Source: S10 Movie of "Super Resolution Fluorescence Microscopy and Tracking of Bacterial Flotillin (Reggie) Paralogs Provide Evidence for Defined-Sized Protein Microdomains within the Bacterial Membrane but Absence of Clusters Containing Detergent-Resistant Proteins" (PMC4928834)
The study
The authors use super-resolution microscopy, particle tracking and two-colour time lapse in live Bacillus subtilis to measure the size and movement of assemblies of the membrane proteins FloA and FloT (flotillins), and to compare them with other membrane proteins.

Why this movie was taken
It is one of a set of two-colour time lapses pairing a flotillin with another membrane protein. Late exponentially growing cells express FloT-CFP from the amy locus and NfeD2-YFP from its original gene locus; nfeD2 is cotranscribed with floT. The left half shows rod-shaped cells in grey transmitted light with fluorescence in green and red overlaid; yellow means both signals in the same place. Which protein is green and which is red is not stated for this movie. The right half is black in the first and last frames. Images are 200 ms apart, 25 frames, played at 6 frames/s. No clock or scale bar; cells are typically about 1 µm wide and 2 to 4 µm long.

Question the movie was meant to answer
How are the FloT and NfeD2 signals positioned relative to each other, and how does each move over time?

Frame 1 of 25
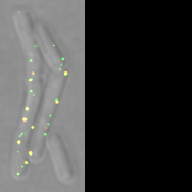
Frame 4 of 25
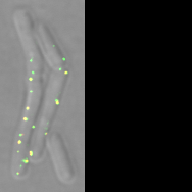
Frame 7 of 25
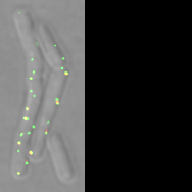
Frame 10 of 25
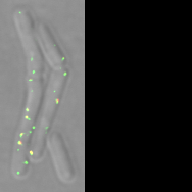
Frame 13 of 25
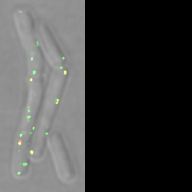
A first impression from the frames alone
Partner loss comes before the widespread label weakens or breaks up at three sites. The bright pair midway along the chain loses most partner by about frames 11–12 and breaks into weak pieces at frames 13–14. The inner-flank site near the lower end is mixed in most images to frame 9, shows almost only the widespread label from frame 10, and then becomes smeared or faint from about frame 12. The lower pole loses partner at frames 23–24 and resolves into two small foci at frame 25. The notes treat these separately. The shared order could mean the partner stabilises FloT assemblies, or that partner leaves as an assembly begins to come apart. Against this, several single-label foci persist without partner, and a dimmer label would fall below the display threshold first in any fading or defocusing assembly.

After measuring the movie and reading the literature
Red label fades first, order shows no cause
At two bacterial membrane spots the red label disappears before the green label weakens, but a shared decline with faster red fading gives that order just as easily, so it does not show that losing one protein makes the cluster fall apart.

FloT and NfeD2 share membrane foci. The first reader saw red "partner" signal leave three sites before green weakened, and asked whether the partner holds assemblies together. The deciding tests, FloT lifetime without nfeD2 and unsaturated channels of known identity, cannot be run here.

What is seen: at the mid-chain pair red falls to 371 by frame 8 and 5 by frame 12, while green holds at 1724 in frame 11 and falls to 412 in frame 14. At the flank green had fallen before red finally went, and the lower pole rests on one last frame. So the order is clear at one of three sites. At the pair green later returns to 1681.

The order alone is not informative. Letting both labels decline together, with the red/green ratio and red bleaching measured here, gives lags at least this long in 47%, 74% and 90% of runs for the upper, lower and flank foci. Matching thresholds removes the lead at both pair foci. Over 13 sites red does not lead green by one or two frames. Four of 19 windows keep green for 10-12 frames without red, and 4 of 9 sharp green drops had no clear red just before. Foci of either protein imaged alone also fade.

Some measurements go the other way. Red was nearly as bright as green at the lower pair focus (ratio 0.94, partly clipped), and at pair and flank it vanished more completely than bleaching elsewhere predicts. Shared decline reproduces that depth only with a high assumed cut-off. Green weakened at 4 of 5 sites with lasting red loss and at 0 of 8 others (post-hoc p=0.007). That fits shared loss as well as dependence. Green also dips to 0.84 around 27 red losses, against 1.06 for mirrored gains. Real loss of the red component at these sites is thus not excluded.

Which protein is red is unknown: Fig 6D and S5A Fig use opposite colours. Faster CFP fading in S7 and S8 leans to red being FloT, if figure colours apply; this is inference and would reverse the proposed meaning.

The source paper reports co-movement, unchanged FloT focus size without nfeD2 and fluorescence regain, but no loss order in the passages read. The 2012 NfeD paper was not accessible.

Verdict: co-loss at a few sites of one movie is plausible; partner loss as its cause is not supported.

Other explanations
1. Red-labelled protein truly leaves first at pair and flank, without causing break-up (about 20%). For: red loss deeper than bleaching predicts. Against: flank order unresolved; the needed cut-off is unknown, so thresholding is not excluded.

2. NfeD2 stabilises FloT, so its loss causes break-up (about 5%). For: order at the pair, and co-loss at 4 of 5 v 0 of 8 sites. Against: red must be NfeD2; long green-only runs; no lead at 1-2 frames; unchanged 85 nm FloT foci without nfeD2, though that is size, not lifetime.

3. Colours reversed: FloT-CFP (red) leaves, then NfeD2-YFP (green) disperses (about 5%). For: S5A Fig colours; CFP loses more than YFP in S7 (89% v 57%) and S8 (80% v 15%) if those movies follow the figures' colours; NfeD2 foci need FloT. Against: Fig 6D shows NfeD2 red; same timing problems.

4. Noise or defocus alone at these sites (about 5%). Likely for the lower pole (one terminal frame; reversible gaps); less so for the pair.

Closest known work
Nearest paper opened: PMC4928834 (source). Same: the two proteins, their co-movement in this movie, FloT bleaching with regain, and FloT focus size without nfeD2. Differs: no timing of label loss and no lifetimes. What is left as new is only the raw red-first order at the pair, which does not survive the controls as evidence of cause.

PMC3415494 (Dempwolff and colleagues 2012, flotillins and NfeD; tried, not open): I take it to be the source's ref 23, credited with FloT-dependent NfeD2 foci and weaker, more numerous FloT foci without nfeD2. Closest lead, unread.

PMC3551649 (opened for NfeD passages): flotillin and dynamin deletions; only a reference matched.
PMC4312047 (opened): no NfeD/YuaF match.
PMC4409396 (search result only).

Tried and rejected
Lagged correlation at 13 sites; survival with and without red, forwards and backwards; red losses v mirrored gains; matched thresholds. My first claim that bleaching plus a dimmer red label is enough was narrowed: with measured ratios it explains the order but not the depth of red loss unless the cut-off is high. S7, S8 and S11 gave no usable survival test because foci move or bleach too fast for fixed windows. Boxy side-lobes on the pair in frames 1-8 look like processing traces.

